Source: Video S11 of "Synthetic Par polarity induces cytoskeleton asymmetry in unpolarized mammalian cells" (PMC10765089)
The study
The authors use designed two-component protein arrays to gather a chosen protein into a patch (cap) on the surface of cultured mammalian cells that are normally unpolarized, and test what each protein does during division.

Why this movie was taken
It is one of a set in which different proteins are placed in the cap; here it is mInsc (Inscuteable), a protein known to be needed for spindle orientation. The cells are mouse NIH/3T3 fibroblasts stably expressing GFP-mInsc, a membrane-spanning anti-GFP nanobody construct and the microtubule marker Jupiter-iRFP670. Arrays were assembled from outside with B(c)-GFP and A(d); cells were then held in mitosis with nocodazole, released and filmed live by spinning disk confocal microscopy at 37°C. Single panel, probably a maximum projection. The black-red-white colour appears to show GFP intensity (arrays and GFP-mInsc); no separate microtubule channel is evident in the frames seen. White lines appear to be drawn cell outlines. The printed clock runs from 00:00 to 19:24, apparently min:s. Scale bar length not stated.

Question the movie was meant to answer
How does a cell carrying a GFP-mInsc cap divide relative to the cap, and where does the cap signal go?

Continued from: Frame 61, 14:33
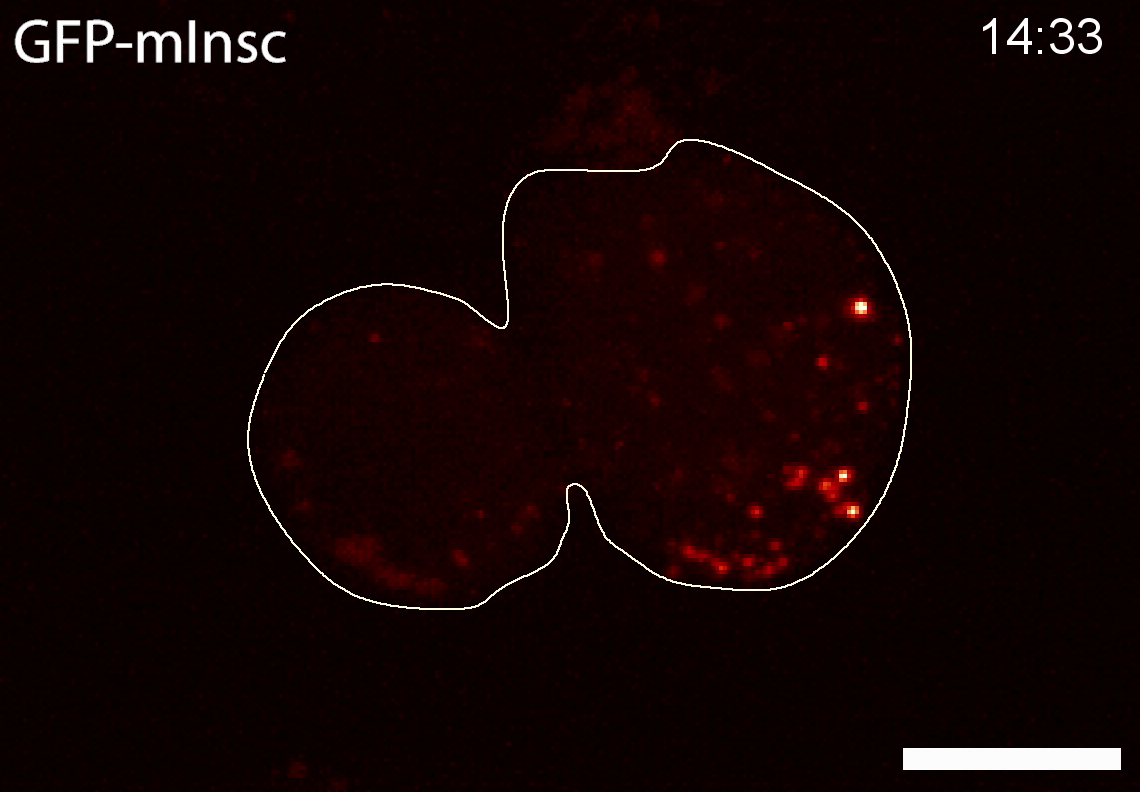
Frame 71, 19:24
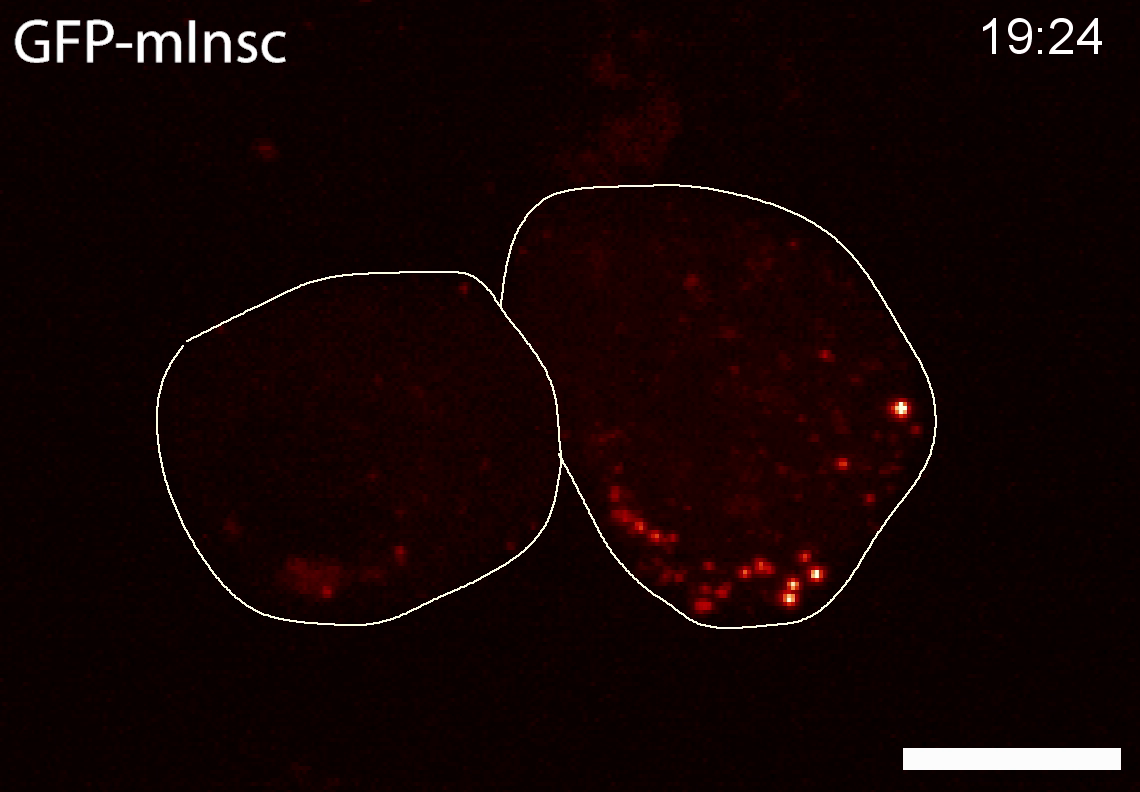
The cell has completed furrow ingression, and two daughters now press together along a broad contact. A thin intercellular bridge may still join them, since abscission takes on the order of an hour in HeLa cells [PMC9730121] and cannot be judged without a microtubule or midbody signal. The bright GFP-mInsc cap has gone entirely to one daughter, while the other keeps the weaker patch.

Inside the cap-bearing daughter, the brightest clusters have turned the same way by roughly 20–25 degrees, so this daughter probably rolled as it settled against its sister. The lower chain moved further, by about 40 degrees, and now lies near the contact; cortical flow toward the division site could add this extra movement. The sister did not roll with it: its patch keeps the same bearing, though its long band has gathered into a compact mass with small fragments. The cap's present position therefore no longer reports the spindle axis.

The sister's projected area has grown by about 40% while the cap-bearing daughter's has hardly changed, so the ratio has fallen to about 1.2. The sister's diffuse GFP signal dimmed over the same interval, which suggests that it is flattening and spreading sooner, or was tilted before. Neither area ratio therefore measures volume, and a real size difference remains undecided.

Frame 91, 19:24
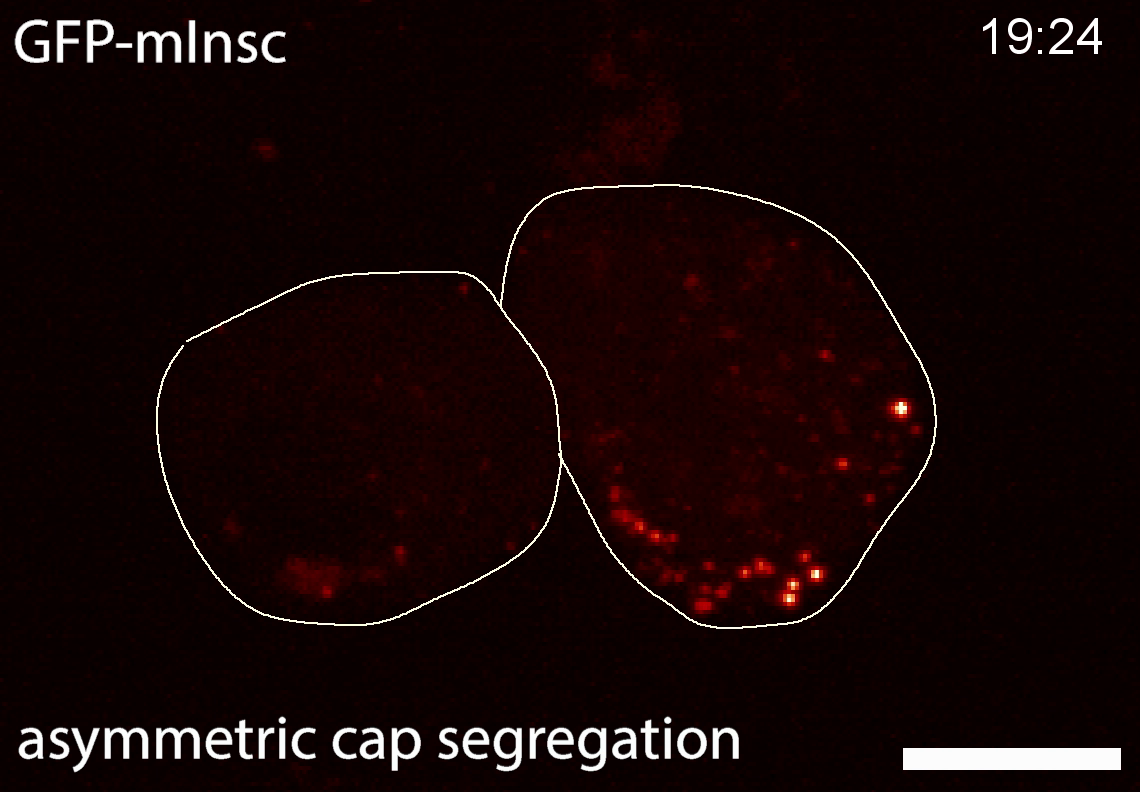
The two daughters have not changed: the clock still reads 19:24 and every GFP cluster is where it was, so this is a held image. The authors' added label, "asymmetric cap segregation", scores the outcome: one daughter has inherited the GFP-mInsc cap. The dim puncta also remain mostly in that daughter, about twice as dense there, while the sister keeps only the weaker patch and a few faint spots.

Asymmetric inheritance is a looser result than spindle orientation. It requires only that the furrow miss the cap; before division the cap spanned about 50 degrees of the outline, so a randomly angled furrow through the cell centre would miss it roughly seven times in ten. In companion movies, cells carrying Par3, Par6, aPKC, kinase-dead aPKC or LGN caps are given the same label, so one such example does not single out mInsc. With the cap some 30–40 degrees off-axis at 14:33, this cell is compatible with mInsc recruiting LGN and pulling on a spindle pole, but equally with no pulling. Deciding between them needs spindle angles from many cells, compared with caps lacking mInsc.

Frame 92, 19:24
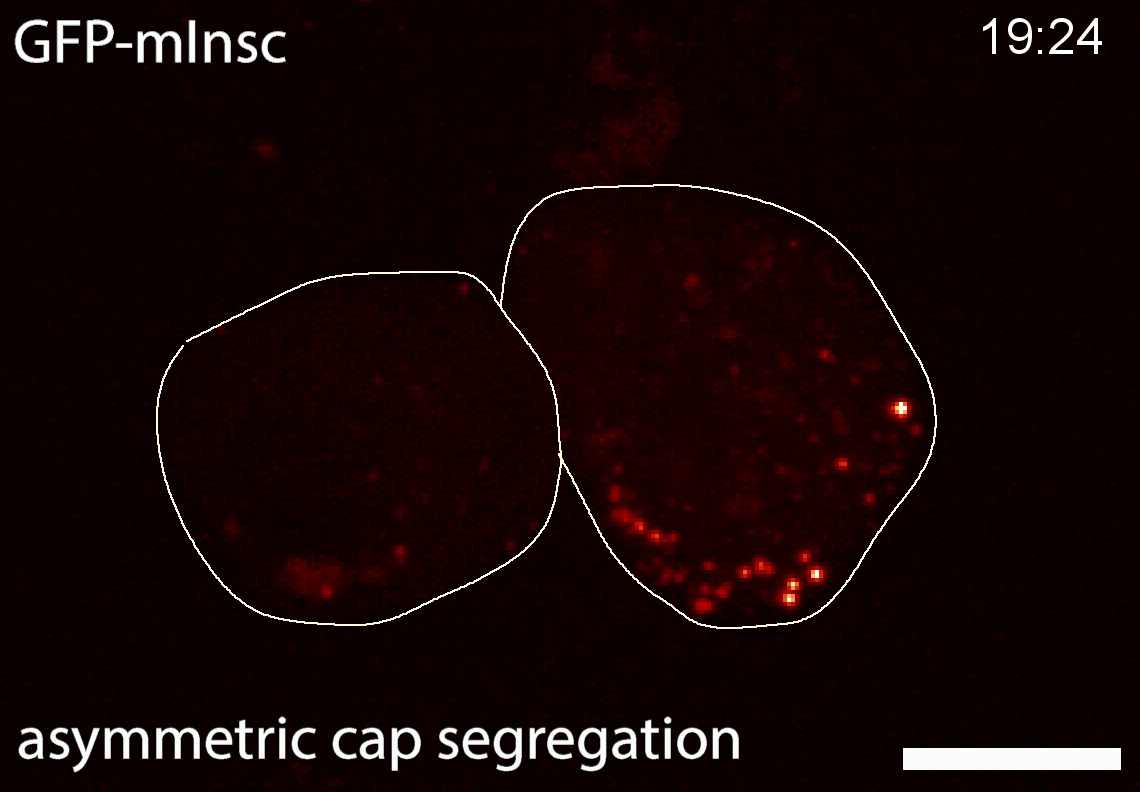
The two daughters are still at 19:24, with every GFP-mInsc cluster in place, so this held image adds nothing about abscission or whether the cap continues to spread.

The sister's weaker patch differs in texture from the inherited cap: it is a diffuse smear with one small bright spot, whereas the cap is a chain of compact puncta. A similar haze lies outside both drawn outlines, above the cap-bearing daughter, so diffuse signal alone does not identify cortical arrays. But the sister's patch turned with the cell by 04:51 and drew out along the curve of the cortex during furrowing, which suggests that it is attached to or just beneath the cell surface. It could be a minor, loosely packed array, GFP-mInsc on membrane near the cortex, or material stuck to the surface.

The sister has therefore not clearly inherited any of the bright cap, but it is not dark. Its interior carries a faint even signal above the surroundings, about half as far above them as in the cap-bearing daughter. Dispersed GFP-mInsc could give this, as could autofluorescence, so the movie does not show that the sister lacks mInsc.

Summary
This mitotic fibroblast carries an artificial polarity. An extracellular protein array clusters a membrane-spanning nanobody construct, which in the published assay also gathers the GFP-tagged protein inside [PMC7617542], here GFP-mInsc, beneath one sector of the cortex. In other systems, Inscuteable recruits LGN, whose NuMA–dynein partners pull on astral microtubules, but Inscuteable also competes with NuMA for LGN [PMC3438535].

At 00:00 the cell is rounded, with one dominant cap of separate clusters. By 04:51 the clusters have kept their order while the cell has probably rolled about 8 degrees as a unit. By 09:42 a one-sided cleavage furrow has formed away from the cap, and the cap has nearly doubled in length. At 14:33 clefts cut in from both sides, and the cap lies wholly in one prospective daughter, its centre roughly 30–40 degrees off the division axis; the weaker patch in the other daughter has also drawn out along the cortex. By 19:24 two daughters press together. One holds the bright clusters, now spread further along its cortex, and the other holds only a weak diffuse patch and faint puncta. Abscission cannot be judged.

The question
The furrow passed across the cap's general axis, missing the cap, and all the bright cap signal went to one daughter. The frames at 09:42 and 14:33 show the division geometry, and 19:24 shows the inheritance.

The movie answers clearly where this cap went, but only partly how division related to it. Alignment was approximate, and the daughter's probable rolling by 19:24 makes the cap's final position useless for inferring spindle angle. No spindle is visible, a random furrow would miss a cap of this span roughly seven times in ten, and companion movies with caps of other proteins are scored the same way, so causation by mInsc is not shown. Array and GFP-mInsc share one label, and the sister keeps a faint diffuse signal that could include dispersed mInsc.

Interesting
1. The cap loosens during cytokinesis. Its clusters separate along the whole row by 09:42, and its lower chain shifts toward the late cleft by 14:33. The sister's weaker patch lengthens along its cortex over the same period, and caps of Par6 and kinase-dead aPKC also spread in companion movies, so this is probably a general effect of division on separate arrays and not an action of mInsc. I am fairly sure of the spreading but less sure whether cortical flow, stretching or rolling dominates. Volumetric imaging with a cortical actin marker, with and without myosin inhibition, would test this.

2. The dim GFP puncta are denser in the cap-bearing half from the start, and about twice as dense in the cap-bearing daughter at the end. They may be peripheral arrays or GFP-mInsc on vesicles; internalized arrays are less likely, since the clusters are reported to resist endocytosis [PMC7617542]. The unevenness is clear, but their location is not. Surface quenching of GFP, an endosome marker and z-sections would distinguish these.

3. The cap-bearing daughter's projected area is about 1.8 times its sister's at 14:33 but only about 1.2 times at 19:24, because the sister's area grows by about 40% while the other's hardly changes. The sister may be spreading sooner or may have been tilted, and a lasting volume difference is undecided. Volume measurements in many cells, including caps lacking mInsc, would test it.

